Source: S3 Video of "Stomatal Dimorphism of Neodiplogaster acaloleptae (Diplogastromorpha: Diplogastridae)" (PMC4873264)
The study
Adults of the nematode Neodiplogaster acaloleptae have one of two mouth (stoma) forms, a fungal-feeding stenostomatous (narrow-mouthed) morph or a predatory eurystomatous (wide-mouthed) morph. The author describes the mouth structure, tests culture conditions that may induce the predatory morph, and films live feeding.

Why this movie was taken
It is the film of the eurystomatous morph with a Caenorhabditis elegans juvenile as prey; the two companion videos show the stenostomatous morph on fungal hyphae and on a dead nematode. According to the methods, eurystomatous females and C. elegans dauer juveniles (strains not given for this film) were placed on 2% agarose under a cover slip and filmed live by light microscopy. Single panel, no fluorescent marker; the yellow-brown tone is not a label. No clock or scale bar is visible, and frame interval and playback speed are not stated. The movie was identified from file order; the frames carry no label, and whether the thin structures near the large worm are prey, hyphae or something else is unsure.

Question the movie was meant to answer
How do the mouth parts and the pharynx move while this morph feeds, and how are their movements related in time?

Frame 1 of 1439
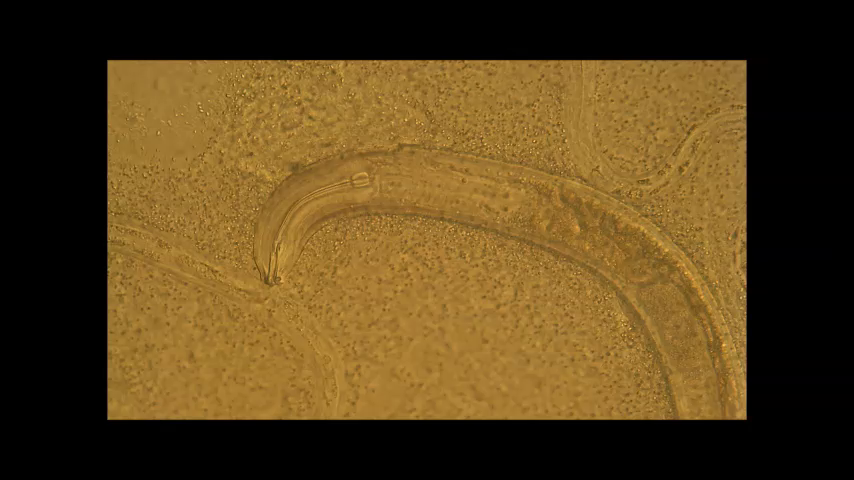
The large worm is a predatory-morph *Neodiplogaster* with its head bent so that the mouth meets a slender, tubular body, possibly the *C. elegans* prey, though its identity is uncertain. Its stoma shows as dark, refractile cuticular walls at the head tip, but the individual teeth cannot be resolved. In diplogastrids, muscles around the stoma swing a movable dorsal tooth against opposing subventral armature to cut prey, and the dorsal pharyngeal gland opens through that tooth. Behind the stoma, the cuticle-lined lumen runs as paired lines through the muscular corpus to a chamber in the median bulb. When radial muscles contract they pull this lumen open and draw fluid in; relaxation closes it and pushes food backward. In other diplogastrids the posterior pharynx is glandular and the basal bulb lacks a grinder, so opening the prey falls to the teeth. Farther back, the granular intestine receives the food.

The worm appears to be at, or just reaching, contact with its target. The bulb chamber looks wide, perhaps caught dilated, but one frame cannot show pumping, and neither piercing nor ingestion is evident. The film can now test whether tooth strokes and pharyngeal pumps are coupled or occur in separate phases.

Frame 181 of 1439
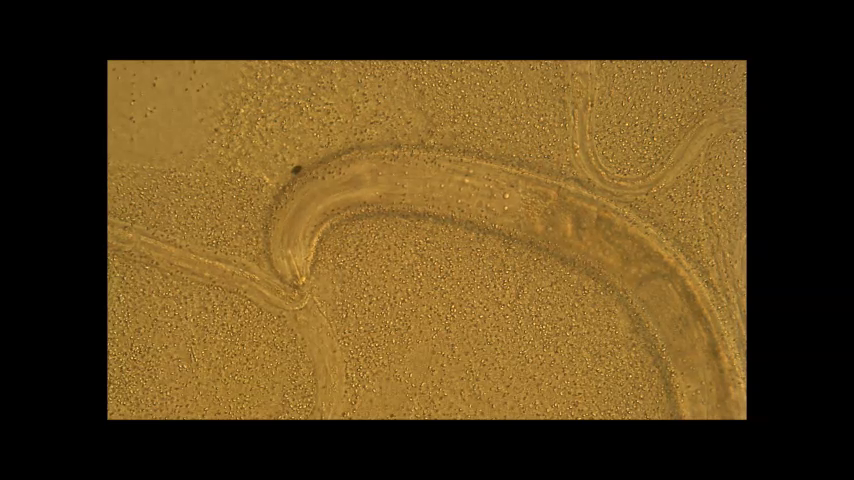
The predator pumps its pharynx while holding its mouth at the slender body. For about the first 60 frames the bulb chamber repeatedly rounds out and narrows, roughly once every nine frames, while the worm hardly moves. The stoma base changes in the same sampled frames as the bulb, which would fit mouthparts and pharyngeal muscle working together; the tooth itself cannot be separated from opening of the adjoining corpus. The bulb later fades because focus leaves it, so pumping cannot be followed to the end.

Granules inside the arm of the slender body slide toward the mouth in two surges, roughly frames 10-48 and 91-160, for a total of more than one neck width, while particles outside stay still. Pumping suction on the contents of an opened prey could do this. Pumps continue into the pause between surges, though, so prey sliding as a whole or liquid flowing along a track remain possible. No granule is seen entering the stoma.

The neck also flexes slowly, carrying the lips by less than half a body width and sharpening the bend. The body does not thrash and no cuticle breach shows.

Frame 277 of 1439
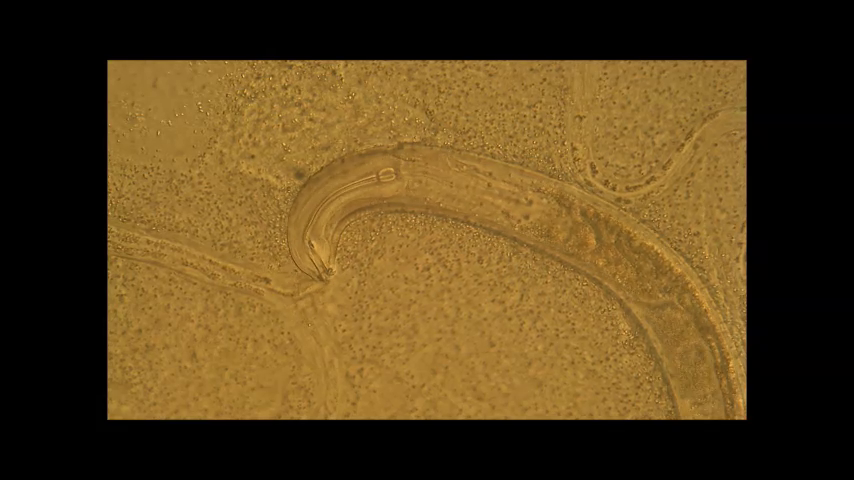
The worm holds its lips at the slender structure, then draws its front end back while a fine, tapered contour still reaches them. The head drifts slowly, then shifts faster late in the interval. The median bulb moves back with the stoma, so body-wall muscle is probably pulling the whole anterior region. This could be a tug by gripping teeth, but adhesion or a meniscus would look similar, and no torn cuticle or escaping contents are visible.

The granules inside the structure now creep only slightly toward the mouth, so the earlier surges have ended.

As the pharynx comes back into focus, its chamber again switches between a divided box and a rounder ring from one sampled moment to the next, and the stoma base changes in the same moments. This suggests that pumping continues during the tug, with stoma base and bulb moving together, although the changing focus makes these cycles less certain than the earlier ones. A separate tooth stroke cannot be picked out at the lips.

The structure's own walls lie passive, so a subdued or dead nematode and a track in the surface film both remain possible.

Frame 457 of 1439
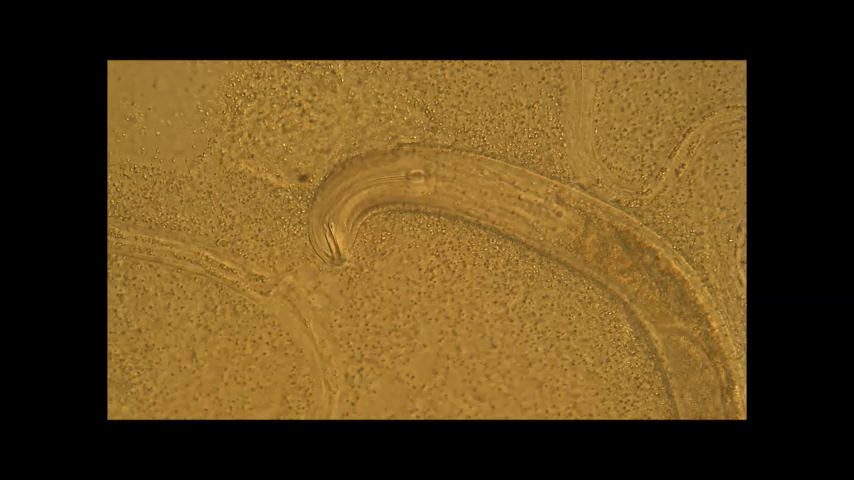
The worm lets go of the slender structure, backs its head into open film, and goes on pumping there. Separation comes early, and the granules inside the structure slip slightly back away from the mouth as it happens, as if a pull on the contents or the wall had been released. The median bulb slides backward farther than the lips do while the neck stays curled. Body-wall muscle is therefore probably drawing the front of the worm back along its own curve.

Isolated bulb dilations appear around frames 334 and 355. From about 380 they become frequent, often only six to fifteen frames apart: the chamber swells for one or two sampled moments, the corpus lumen splits into two lines, and both narrow again. Such brief reversals cannot be the slow focus drift. The stoma base changes in the same frames, but a tooth swing is not separable. Pumping therefore does not need contact with the target; the worm may be drawing in surrounding liquid or swallowing what it already took up.

The structure stays behind as a smooth bend, without fragment, leaking contents or escape movement. A failed or finished bite, adhesion and a stretched meniscus all remain possible.

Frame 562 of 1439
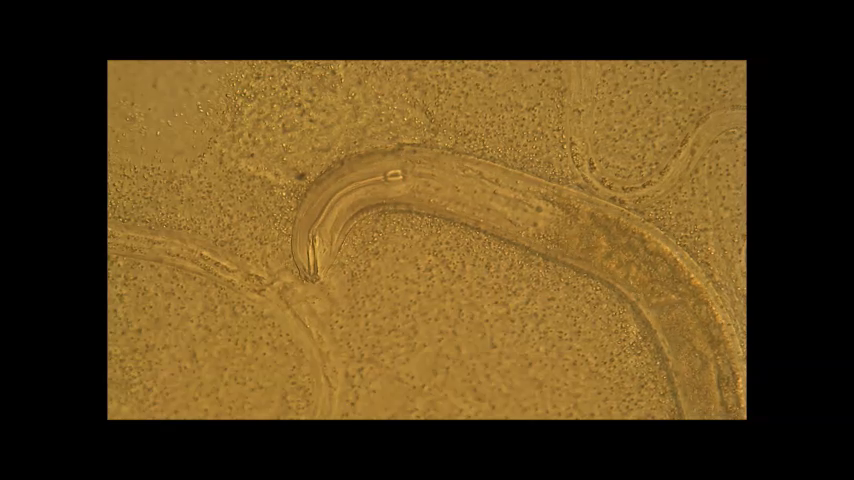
The worm stops pumping and then switches from backing up to advancing, bringing its mouth back toward the bend in the slender structure. The neck first uncurls, swinging the lips sideways while the median bulb hardly moves. The bulb still dilates briefly around frames 484 and 499 and most widely at 508, when the corpus lumen opens into two separate lines with it. After about 514 the chamber keeps one narrow shape while in sharp focus, so radial pharyngeal muscle has gone quiet.

Near the end, the head extends and the bulb and granular midbody contents shift forward with it. That order suggests local neck bending by body-wall muscle, followed by a forward push of the trunk. The pharynx falls silent some 45 frames before this push begins, so crawling itself did not interrupt it; the worm may have switched from intake to searching. A spontaneous change of direction would look the same. The lips end close to the structure, but contact or biting is not clear, and the structure shows no response of its own.

The stoma walls look narrower and more parallel, but head rotation could explain that.

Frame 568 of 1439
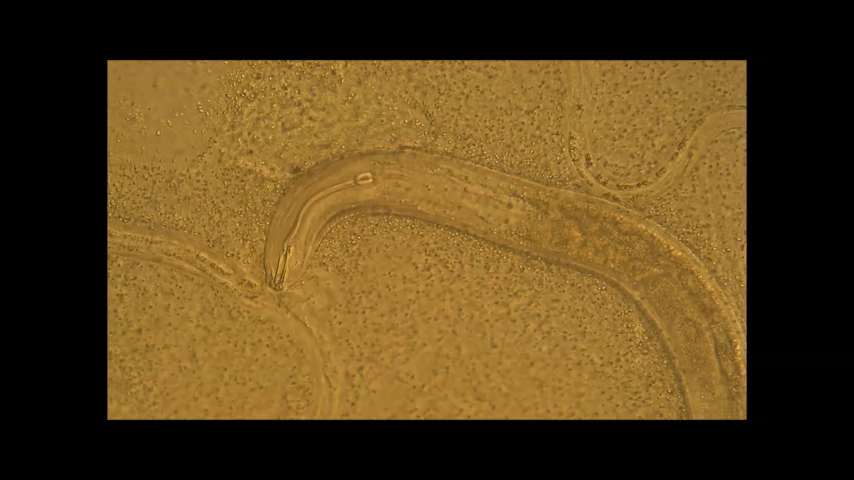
The worm drives forward and brings its lips onto the bend of the slender structure. Stoma, corpus and median bulb advance together by roughly half a neck width, and the granular intestinal contents move forward too, so body-wall muscle is driving the whole front end along its curve, with the neck opening slightly. The front end keeps up a good speed as the lips reach the structure, so the target offers little visible resistance and touch does not clearly halt the worm. In nematodes generally, sensory endings around the lips detect contact, but no reaction to it shows here.

The target neither dents clearly nor moves away, so this is an approach to contact, not an attack.

The stoma walls tilt with the head, with no separable tooth stroke. The bulb chamber keeps the same narrow, resting shape throughout. Thus locomotion repositions the mouth while pharyngeal muscle stays quiet, though a pump shorter than the gap between sampled moments could still be missed.

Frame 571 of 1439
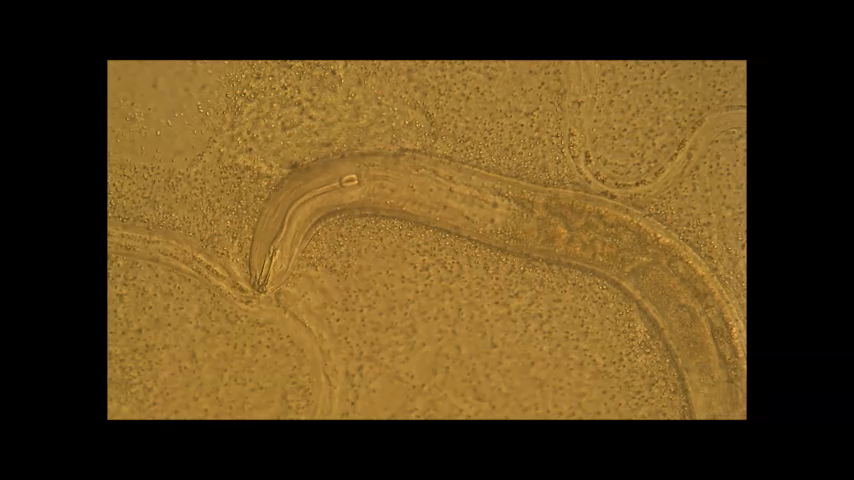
The worm keeps pushing forward, now carrying its lips sideways along the slender structure rather than into it. The median bulb travels roughly a quarter of a neck width and the stoma slightly more, while the neck keeps nearly the same curve. This matches the speed of the approach just before, so it is one continued effort rather than a new strike. Body-wall muscle behind the pharynx is therefore probably feeding the curved front end forward as a unit.

Particles on the structure beside the lips shift the same way, though less far, while background debris nearby stays put. The worm is thus displacing this material, by pressing, adhesion or a moving meniscus; gripping is possible but unproven, and no cuticle breach appears.

The stoma walls keep their spacing and the bulb chamber keeps its narrow resting shape, so the shove proceeds without a recognisable tooth stroke or pump.

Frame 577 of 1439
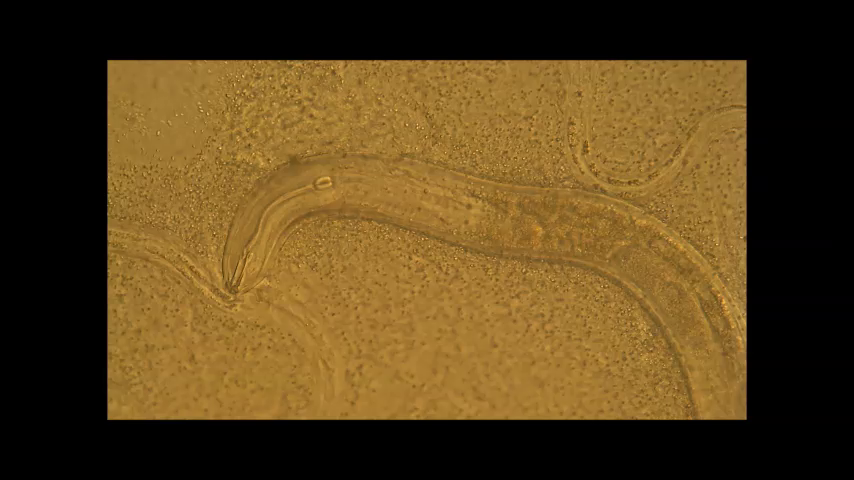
The worm keeps crawling forward, and the whole body now drives the push. The lips, median bulb and granular intestinal contents all advance by nearly half a neck width, while nearby debris stays put. Body-wall muscle farther back is probably propelling the trunk along its own track. The advance holds about the same pace throughout, which argues against rising resistance at the lips.

The bend in the slender structure travels with the lips nearly as far as they do, while its distant parts hold their place. The earlier sideways slide along it has therefore become mostly pushing or dragging. A pliable body would deform this way, but so would a liquid film, and a small pointed fold trailing from the inner side of the neck is consistent with a film. No breach or active resistance shows.

The stoma walls keep their spacing and the bulb chamber keeps its narrow resting shape, so locomotion again proceeds without a recognisable tooth stroke or pump.

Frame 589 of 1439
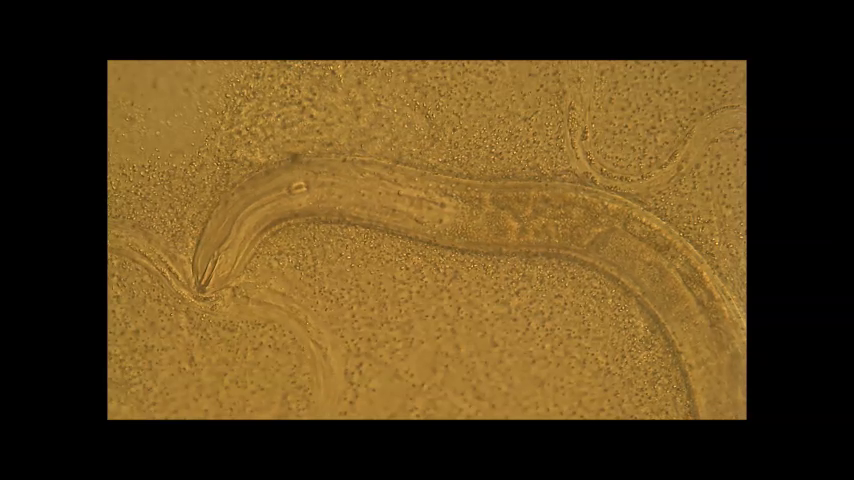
The worm finishes its forward run, slowing as its lips press the bend outward. The granular intestine, bulb and lips keep the pace of the preceding push at first and all slow near the end, covering about half a neck width. Lips and bulb move nearly together, the lips carrying on a little farther as the neck opens slightly. Trunk body-wall muscle therefore probably pushes the front end as one piece until the propulsive wave fades, although drag from the displaced material could also slow it.

The lips do not advance in the direction they point; they sweep sideways. I should correct "along its own track": that fits the trunk, but the curved neck slips outward into fresh film.

The bend in the slender structure keeps pace with the lips while its far parts hold still. Pushing a pliable body would explain this, but so would a liquid film tethered to the head. Nothing shows a breach.

The stoma walls tilt with the head. The bulb chamber keeps its narrow resting shape, softening only as the lumen loses focus, so even fast crawling does not trigger a pump.

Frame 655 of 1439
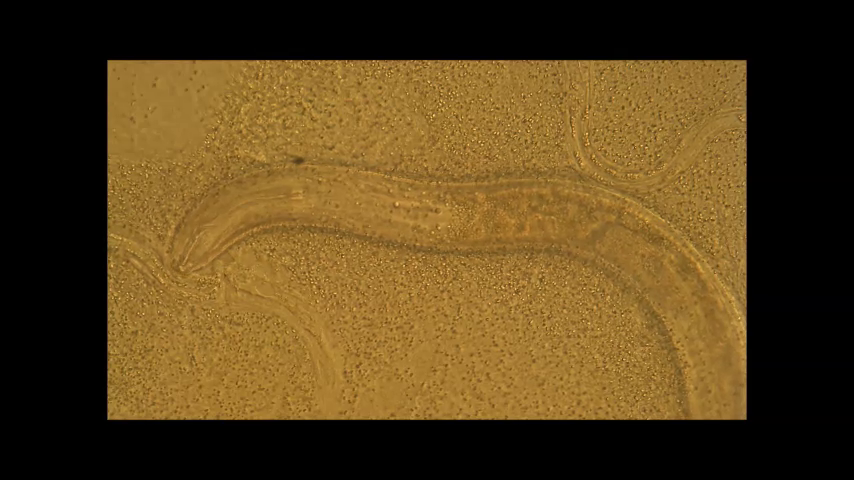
The worm stops surging and sweeps its head across the slender structure. The median bulb first slides forward by about a quarter of a neck width while the lips swing outward and then curl back in, so the neck bends more sharply. The bulb then slips back to about its starting point as the neck straightens and the lips swing outward, fastest at the end. Alternating body-wall muscle contraction on the two sides of the neck, with a small trunk advance and retreat, probably drives this, as in searching or probing; a failed bite is possible.

The bend no longer keeps pace with the lips, which end beside one arm of it, and granular particles fill the gap behind them. A film or cleared track fits this loss of a continuous outline better than a solid body, weakening the prey reading.

The stoma walls briefly fan out as the head curls, then narrow. Tooth movement could do this, but head rotation is likelier. The bulb chamber fades with shifting focus, so no pump is identifiable.

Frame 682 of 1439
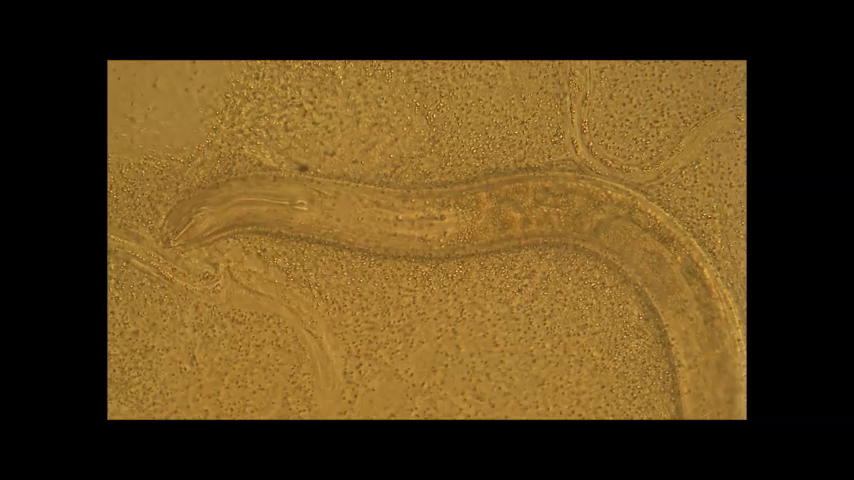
The worm repeats its search-like stroke: a short push into the bend of the slender structure, then a withdrawal. The bulb and granular intestine slide forward while the neck curls and brings the lips into the bend. They then slip back as the neck straightens and the lips swing outward, fastest at the end. The trunk behind the pharynx also becomes more sinuous, so a body-wall muscle wave probably drives both neck and trunk, rather than the neck alone as I emphasised before.

The bend wraps closely around the lips during contact but stays behind when they leave, with loose particles in its pocket. No fragment or clear leak appears, so a film or track remains at least as likely as prey.

The stoma walls stand out as two dark rods at contact and thin to a fine line on withdrawal. Tooth movement is possible, but head rotation explains it equally well. The bulb chamber sharpens with focus and keeps its narrow resting shape, so this stroke again runs without a pump.

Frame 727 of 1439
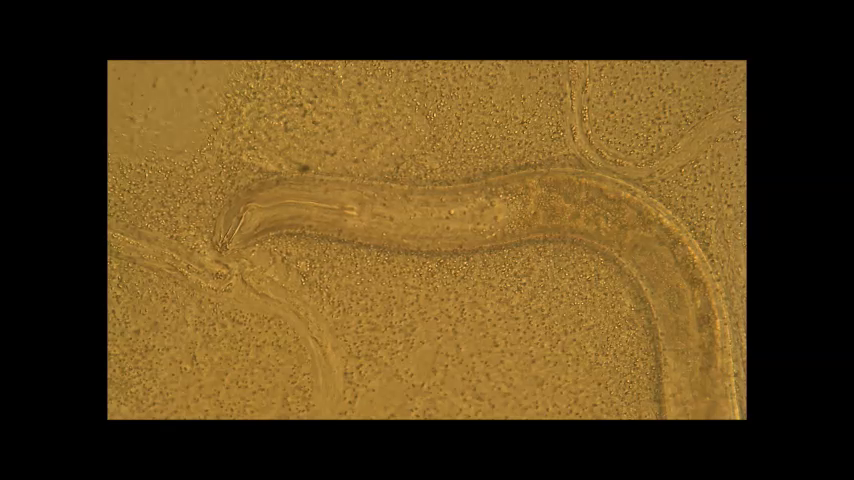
The worm reverses, then curls its head back to the slender structure, so the probing resumes from a new position. Lips, median bulb and the front of the granular intestine all slip back by about three-quarters of a neck width, fastest early on, while the neck straightens and lifts the lips away. The bulb then nearly stops as the neck bends again and brings the mouth to the bend. Body-wall muscle probably drives first a whole-body reversal, then a local head curl.

The trunk also settles toward the inside of its curve, leaving a streaked strip beside its outer edge. A moving body can thus mark this particle film, which supports tracks as one explanation for the slender contours; the target itself still shows no activity or breach.

The stoma walls narrow as the head straightens, then separate into dark rods as it curls. This repeated link with posture favours head rotation, though tooth opening on approach remains possible. The bulb chamber stays visible and keeps its narrow resting shape through reversal and return, so the pharynx remains quiet while the worm relocates its mouth.

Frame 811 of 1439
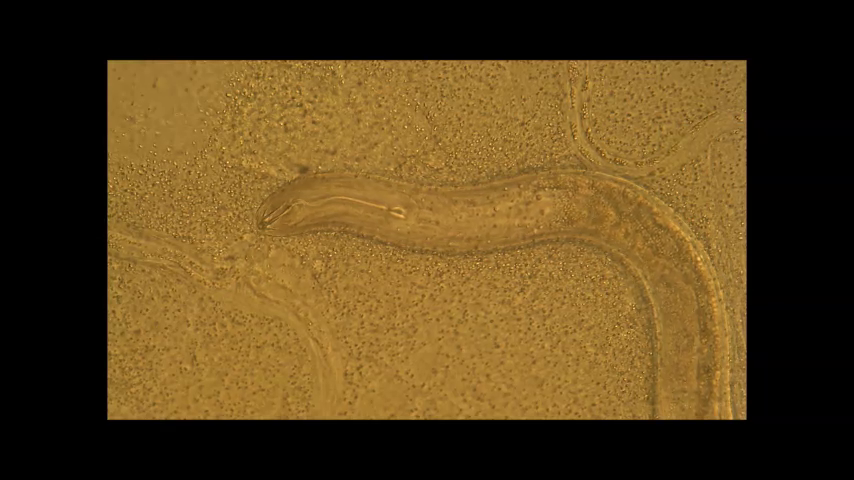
The worm first presses its head deeper toward the slender structure, then backs away. The neck curls while the median bulb stays nearly still, carrying the lips along the inner edge of the bend, as local contraction of neck body-wall muscle would do. Early in this curl, around frames 745-748, the bulb chamber widens once and narrows again, probably a single pump as the mouth reaches the structure; no train follows. The bulb and granular intestine then slide steadily back by about three-quarters of a neck width while the neck uncurls and the lips lift clear. This again pairs a head probe with a whole-body reversal, though whether touch triggered the retreat is unknown.

The sharp crumple at the bend fades to a soft, particle-strewn contour, with no visible wound or held fragment. That again favours a film or track over a bitten animal.

The stoma walls fan apart during the curl but remain separate dark rods as the neck straightens, weakening my earlier link between straightening and narrowing; head rotation and slight tooth movement remain indistinguishable. During the retreat the sharply focused chamber keeps its narrow resting shape and only tilts with the body, so no pump accompanies it.

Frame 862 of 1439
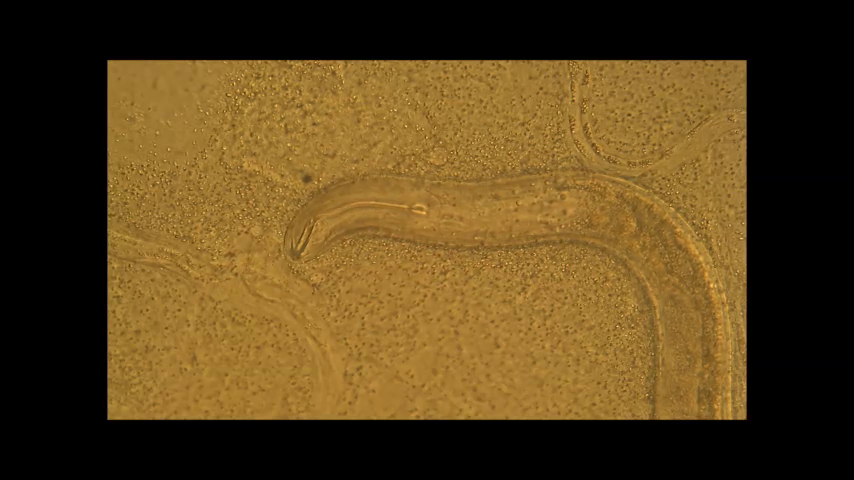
The worm finishes its reversal and then nods its head repeatedly, with little trunk movement. The median bulb slides back by about a third of a neck width, mostly early on while the neck briefly straightens, then nearly stops. The lips curl inward quickly, lift slightly and curl in again. Alternating contraction of neck body-wall muscle on the two sides probably drives these strokes, as in local searching. The lips end over particle-strewn film beside the slender structure, with no held prey, fragment or response there.

The corpus lumen kinks or becomes wavy as the neck straightens, then runs smooth when it curls. This probably reflects passive slack and stretch of the cuticular lining, although corpus muscle or movement of the stoma could contribute.

The stoma walls thin to a line when the head lifts and return as paired rods when it curls, strengthening the link with posture. The sharply focused bulb chamber tilts with the neck but keeps its narrow resting width, so the worm nods without pumping.

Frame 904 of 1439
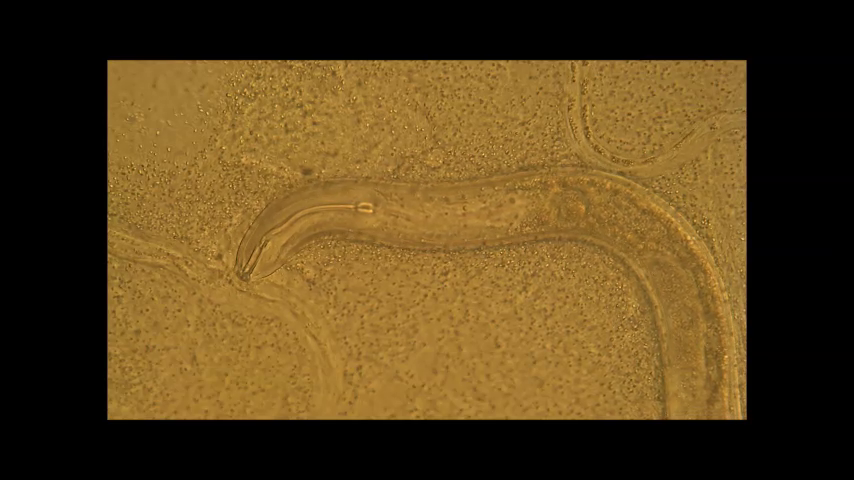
The worm nods a little longer and then switches to a forward push that brings its lips back to the slender structure. The lips curl inward, lift and curl again while the median bulb creeps forward by about a third of a neck width. Then the lips, bulb and front of the intestine advance together, fastest at the end, for a total of nearly one neck width. Local neck body-wall muscle probably aims the mouth first, and trunk muscle then drives it forward.

The soft contour becomes a more distinct bend running past the lips as they arrive. Its reappearance at contact suits a liquid film or track touching the head, though a pliable body pressed at the same spot could look similar. No breach or capture is visible.

The corpus lumen stays wavy behind the stoma through both lift and curl, smoothing only with the push, so my link between waviness and neck straightening was too simple. The stoma walls remain paired and the bulb chamber keeps its narrow resting shape, with no identifiable tooth stroke or pump.

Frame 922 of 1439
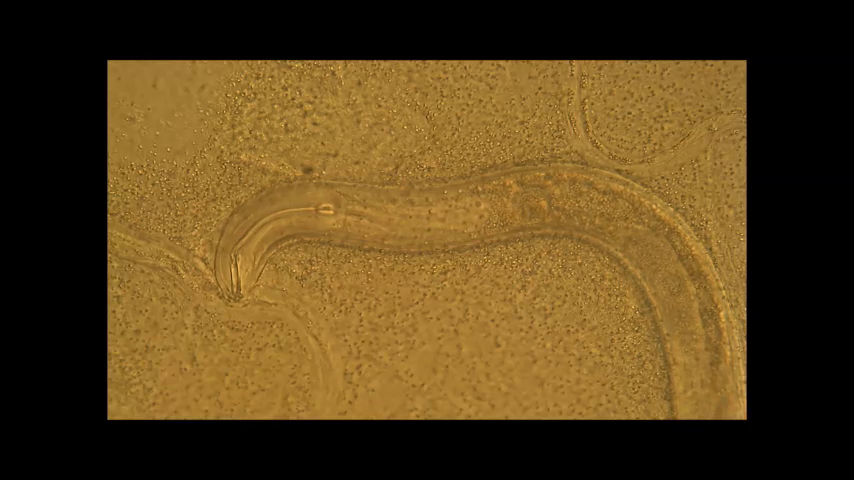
The worm keeps driving forward from the trunk, but its lips nearly stall on the slender structure, so the neck folds more sharply behind them. The front of the granular intestine and the median bulb advance together by about two-thirds of a neck width, fastest early but never stopping. The lips cover only about half that distance, most of it early. Trunk body-wall muscle is probably pushing from behind while the head is held up by contact or film drag; active contraction on the inner side of the neck would also turn the mouth to face the structure more squarely, as it now does.

The contour yields slightly and crumples around the lips, yet shows no breach, leak or movement of its own. A head arrested against something pliable suits prey somewhat better than the preceding nods in open film, but a meniscus could also hold it.

The stoma walls persist as paired dark rods that turn with the head. The corpus lumen stays smooth and the bulb chamber narrow, so this sustained pressing has not yet set off a recognisable tooth stroke or pump.

